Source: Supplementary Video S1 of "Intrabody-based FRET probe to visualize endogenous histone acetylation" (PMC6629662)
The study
The authors build a genetically encoded, single-chain FRET probe for histone H3 lysine 9 acetylation (H3K9ac) and test it in cultured human cells. An antibody fragment against H3K9ac (scFv 19E5) sits between a yellow (YPet) and a cyan (SeCFP) fluorescent protein, with an H3 tail at the C-terminus. The FRET index is the yellow/cyan intensity ratio under cyan excitation.

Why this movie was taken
It is part of the live-cell test of the probe. Human osteosarcoma U2OS cells transiently expressing the probe are treated with 1 µM trichostatin A (TSA), a histone-deacetylase inhibitor. Spinning-disk confocal, 100x objective, 405 nm excitation, cyan and 520 nm emission collected, one image every 10 min according to the text. Single panel. The colours look like a cyan and yellow overlay, but the colour code is not stated. No clock or scale bar is printed; the time of TSA addition relative to the first frame is not given. Videos S1 and S2 share one description.

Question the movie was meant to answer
Do the probe's distribution and its cyan/yellow signal in nucleus and cytoplasm change over time with TSA, and if so how?

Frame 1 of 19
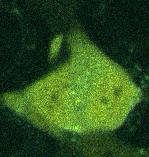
The system is chromatin acetylation in U2OS cells, reported by a soluble probe. Histone acetyltransferases add acetyl groups to H3 lysine 9 and deacetylases remove them, so H3K9ac reflects a balance; in other work it marks active promoters. TSA blocks zinc-dependent deacetylases, which should let acetylation build up. The 19E5 fragment can bind H3K9ac on nucleosomes or, if it becomes acetylated, on the probe's own H3 tail. Binding is meant to change the coupling of SeCFP to YPet, and retention on chromatin could also shift the probe toward the nucleus.

At this point the probe fills nucleus and cytoplasm alike, suggesting a large mobile pool with little net concentration on chromatin. Two yellower areas, one containing one dark spot and the other two, are probably nuclei, the spots being nucleoli that largely exclude the probe. The greener zone between and around them is probably cytoplasm. I cannot tell whether this is one binucleate cell or two touching cells, perhaps recent daughters, since no boundary is resolved.

The yellower nuclei could mean a higher YPet/SeCFP ratio, but an overlay is not a calibrated FRET index, and cytoplasmic autofluorescence at 405 nm could add cyan. Whether TSA is already present is unknown, so this is a reference, not a proven untreated baseline.

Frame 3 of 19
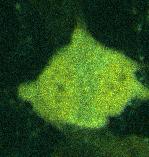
The cell or cell pair is remodelling its edge over about 20 minutes, while the probe still fills nucleus and cytoplasm alike. One pointed end pulls back into a blunt stub, mostly in the second interval, while the opposite side pushes out a narrow process between newly concave margins. This is probably ordinary actin-driven protrusion and adhesion release; nothing here ties it to TSA. The separate bright sliver is gone after the first interval, through retraction, drift or leaving the focal plane.

Both nuclei stand out a little more clearly as yellower areas flanking a greener cytoplasmic strip, but no membrane is resolved within that strip, so one cell or two remains open. Signal looks somewhat brighter in both compartments by the end, which fits a contracting, thicker cell or a focus change better than selective chromatin recruitment. The nucleoli of one nucleus sharpen and then fade, supporting a shift in focal plane. I see no convincing acetylation response yet.

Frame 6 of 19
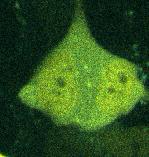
The cell keeps its probe spread through both compartments, but over these 30 minutes the nuclei become easier to tell from the cytoplasm. Both nuclei become richer in YPet relative to SeCFP, by roughly 5-15% in the displayed balance, while the balance in the cytoplasm hardly changes. One nucleus also gains probe steadily against the cytoplasm, from about 1.2 to 1.3 times its level; the other stays near 1.1. This could be an early rise in nuclear FRET together with a small net nuclear gain of probe. The cytoplasm has barely dimmed, so thinner cytoplasm above and below the nuclei explains little of it, although nucleolar sharpness comes and goes and focus may still contribute. No bright chromatin foci form.

The cell also draws out one end into a long tapering tail, while the process on one side shortens and the blunt stub opposite merges into a broad corner, consistent with continued actin and adhesion turnover. Cytoplasm runs unbroken from that tail between the nuclei, which favours one binucleate cell without proving it. Small bright puncta persist between the nuclei, possibly endosomes or lysosomes; they are not evidence of acetylation.

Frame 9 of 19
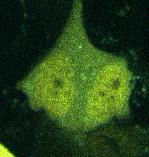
The cell now holds relatively more probe in its nuclei than in its cytoplasm. Nuclear signal stays nearly level while the cytoplasm loses roughly a sixth of its own, so the nuclei reach about 1.3 and 1.5 times the cytoplasm and both outlines emerge. The dimming is gradual; it looks abrupt in the last frame because the background outside the cell also drops by about a third there, through a change in illumination or medium rather than in the cell. The cell has not spread overall, so simple thinning fits less well. As H3K9ac builds up, chromatin could be retaining more probe: in tobacco cells the same 19E5 fragment brightens in the nucleus and dims in the cytoplasm within an hour of TSA [PMC5394682]. A fusion of roughly 80-90 kDa would cross nuclear pores slowly, consistent with a change over tens of minutes. Local thinning or loss of cytoplasmic probe remains possible. The nuclei also stay relatively YPet-rich, which could be higher FRET but is not a calibrated measure of it.

The nucleus with several nucleoli shifts inward as the adjacent process retracts, and a third nucleolus comes into view, probably through rotation or focus. The tail fills out along its outer length, and the opposite margin becomes scalloped late. No chromatin foci form.

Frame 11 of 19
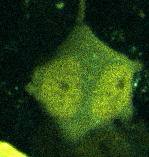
The nuclei go on gaining on the cytoplasm over these 20 minutes, from about 1.3 to 1.4 times its probe signal in one and from 1.5 to nearly 1.7 in the other. Nuclear signal itself hardly changes; the cytoplasm keeps dimming. That fits continued retention on acetylated chromatin while unbound probe is exported, degraded or bleached, but it does not show which. Probe remains diffuse within the nuclei. The smaller nucleoli of one nucleus fade while its largest stays distinct, probably through a focus shift or rotation.

The tail, its base and the strip between the nuclei share much the same YPet-to-SeCFP balance, clearly below that of both nuclei. The colour difference therefore separates nucleus from cytoplasm as compartments, and is not confined to an organelle-rich strip, though cyan autofluorescence could still contribute throughout the cytoplasm.

The tail's broad base collapses to a thin thread as the cell body forms a shoulder below it, probably by contraction drawing cytoplasm inward. One corner rounds out and then sharpens again, while the opposite one extends a point, consistent with protrusion between retained adhesions.

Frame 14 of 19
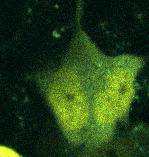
The nuclei become richer in probe relative to the surrounding cytoplasm, a little in every interval of this half hour, reaching about 1.6 and 2 times its level. Their signal rises modestly, especially at the ends away from the tail, while the cytoplasm at the tail's base dims. Continued retention on acetylated chromatin remains plausible. However, one nucleus is much dimmer at its tail-side end, probably because it is tilted through the optical section, so position also affects brightness. The nuclei show no clear further shift toward YPet, and nucleoli still exclude the probe.

The cell also reshapes around its nuclei. One side process thins and fades as that flank withdraws, and the adjacent nucleus moves away from the tail farther than its partner, narrowing the strip between their far ends. The opposite corner swells into a broad lobe, and the end away from the tail becomes blunt. Uneven contraction and protrusion probably push or pull the nucleus; no link to TSA is shown.

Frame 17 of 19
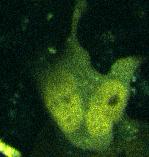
The nuclei still edge ahead of the cytoplasm, but the gain slows. Their advantage over the nearby cytoplasm grows by only about a tenth over these 30 minutes, mostly while the cytoplasm dims, and by the end it is levelling off at nearly twofold. The YPet-to-SeCFP balance within the nuclei does not rise. A slowing gain would fit chromatin binding and nuclear exchange nearing balance, but not a continuing FRET response that this overlay can resolve. The probe stays diffuse, without chromatin foci.

One nucleolus becomes larger and darker while the main one in the other nucleus fades. Opposite changes favour rotation or tilt through the optical section over a shared nucleolar response to TSA.

The margin between tail and corner lobe retracts steadily into a deep notch, leaving the lobe as a blunt process, while the far end passes from pointed to rounded. The nucleus beside the lobe moves away from the tail, probably carried by this contraction. Cytoplasm still joins the tail to the region between both nuclei, so one binucleate cell remains likely.

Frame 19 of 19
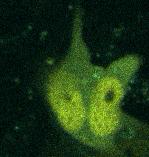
The nuclei keep their probe enrichment to the end, with sharper outlines but no clear further rise over these 20 minutes and no shift toward YPet. One nucleus regains signal at its tail-side end, which had been dim, supporting my earlier reading of tilt through the optical section rather than local loss of acetylation. Nucleoli still exclude the probe and no chromatin foci form.

The nucleus beside the lobe turns more parallel to its partner and indents on its outer flank, probably under cytoskeletal pressure. The notch floor advances a little as cyan-rich puncta cluster there, possibly autofluorescent lysosomes. The tail thickens toward its root while its distal end fades, and the shoulder of cytoplasm below it narrows.

Across the movie, the lasting change is relative nuclear enrichment, from about 1.1-1.2 to nearly twice the cytoplasm. It comes mainly from the cytoplasm losing some 40% of its signal while the nuclei roughly keep theirs. Greater retention on H3K9-acetylated chromatin under TSA could explain it, but cell shape, focus, bleaching and probe turnover remain alternatives. The early nuclear shift toward YPet is suggestive of FRET, but without calibrated ratio images or an untreated control it is unproven.

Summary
In these U2OS cells, acetyltransferases and deacetylases set H3K9ac levels, and TSA blocks zinc-dependent deacetylases. The probe's 19E5 fragment can bind acetylated H3K9 on nucleosomes or on its own H3 tail, so the probe can respond by changing FRET or by staying longer on chromatin.

At 0 min (frame 1, assuming 10 min per frame) the probe filled nucleus and cytoplasm almost equally, with nuclei only about 1.1-1.2 times brighter. Enrichment then built up gradually: roughly 1.1 and 1.3 in the two nuclei at 50 min (frame 6), 1.4 and 1.7 at 100 min, 1.6 and 2 at 130 min, levelling off at about 140-150 min. The cytoplasm lost some 40% of its signal while the nuclei roughly kept theirs. In this optical section the missing probe therefore did not simply reappear in the nuclei. Retention on acetylated chromatin with loss of unbound probe would fit; so would bleaching offset by nuclear entry, or cell thinning. The probe stayed diffuse and largely excluded from nucleoli.

Meanwhile the cell, probably binucleate, drew out a tail, withdrew a flank and formed a lobe beside a deep notch. Actin and adhesion turnover probably drove this.

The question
The distribution does change: probe is nearly uniform in frame 1, modestly nuclear in frame 6, and clearly nuclear in frames 11, 14 and 19, with most of the shift complete by frame 14. The companion cell in Video S2, under the same description, behaves alike. The direction matches other work, where the same antibody fragment fused to GFP became brighter in the nucleus and darker in the cytoplasm under TSA, while GFP alone did not [PMC5394682].

The YPet/SeCFP balance also changes. Within the nuclei it rises by roughly 15% in the first 70-100 min and then stays level; the cytoplasm shows no matching rise. Much of this precedes the strongest cytoplasmic dimming. The authors' title for the videos claims both nuclear accumulation and a FRET increase, and this cell is consistent with both. The FRET part remains suggestive, because the overlay is not a calibrated ratio, overlying cytoplasm can tint the nuclei and autofluorescence may add cyan. Unknown TSA timing and no untreated cell mean neither change can be assigned to TSA from these videos alone. A drop in cell-free background between 70 and 80 min occurs in both videos, so it reflects illumination or medium, not the cells.

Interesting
1. The cytoplasm loses signal while both nuclei keep theirs. Chromatin could be protecting or retaining the probe while the cytoplasmic pool is imported, degraded, bleached or thinned. I am confident of the dimming, unsure of the cause. Z-stacks with a volume marker, FRAP, and a non-binding scFv with and without TSA would separate these.

2. The nuclear shift toward YPet seems to finish before the nuclear enrichment does. FRET could saturate early, for example by binding to the probe's own acetylated tail, while retention on nucleosomes continues. The order is moderately clear in one cell; the mechanism is a guess. Two nuclei in what appears to be one cytoplasm behave in parallel, which helps as an internal replicate. Calibrated ratio tracking, with a mutant probe tail, would test it.

3. The nuclei become somewhat narrower and tilt toward each other at the end away from the tail, and one indents late beside the notch as the cell contracts. In other work TSA decondenses chromatin and softens nuclei [PMC13052731], and raises tubulin acetylation through HDAC6 [PMC6282003], so TSA could make nuclei more deformable or alter the forces on them. The shape change is fairly clear, although tilt through the section contributes; the TSA link is a guess. Three-dimensional imaging of vehicle- and TSA-treated cells, with myosin or HDAC6 inhibition, would test it.

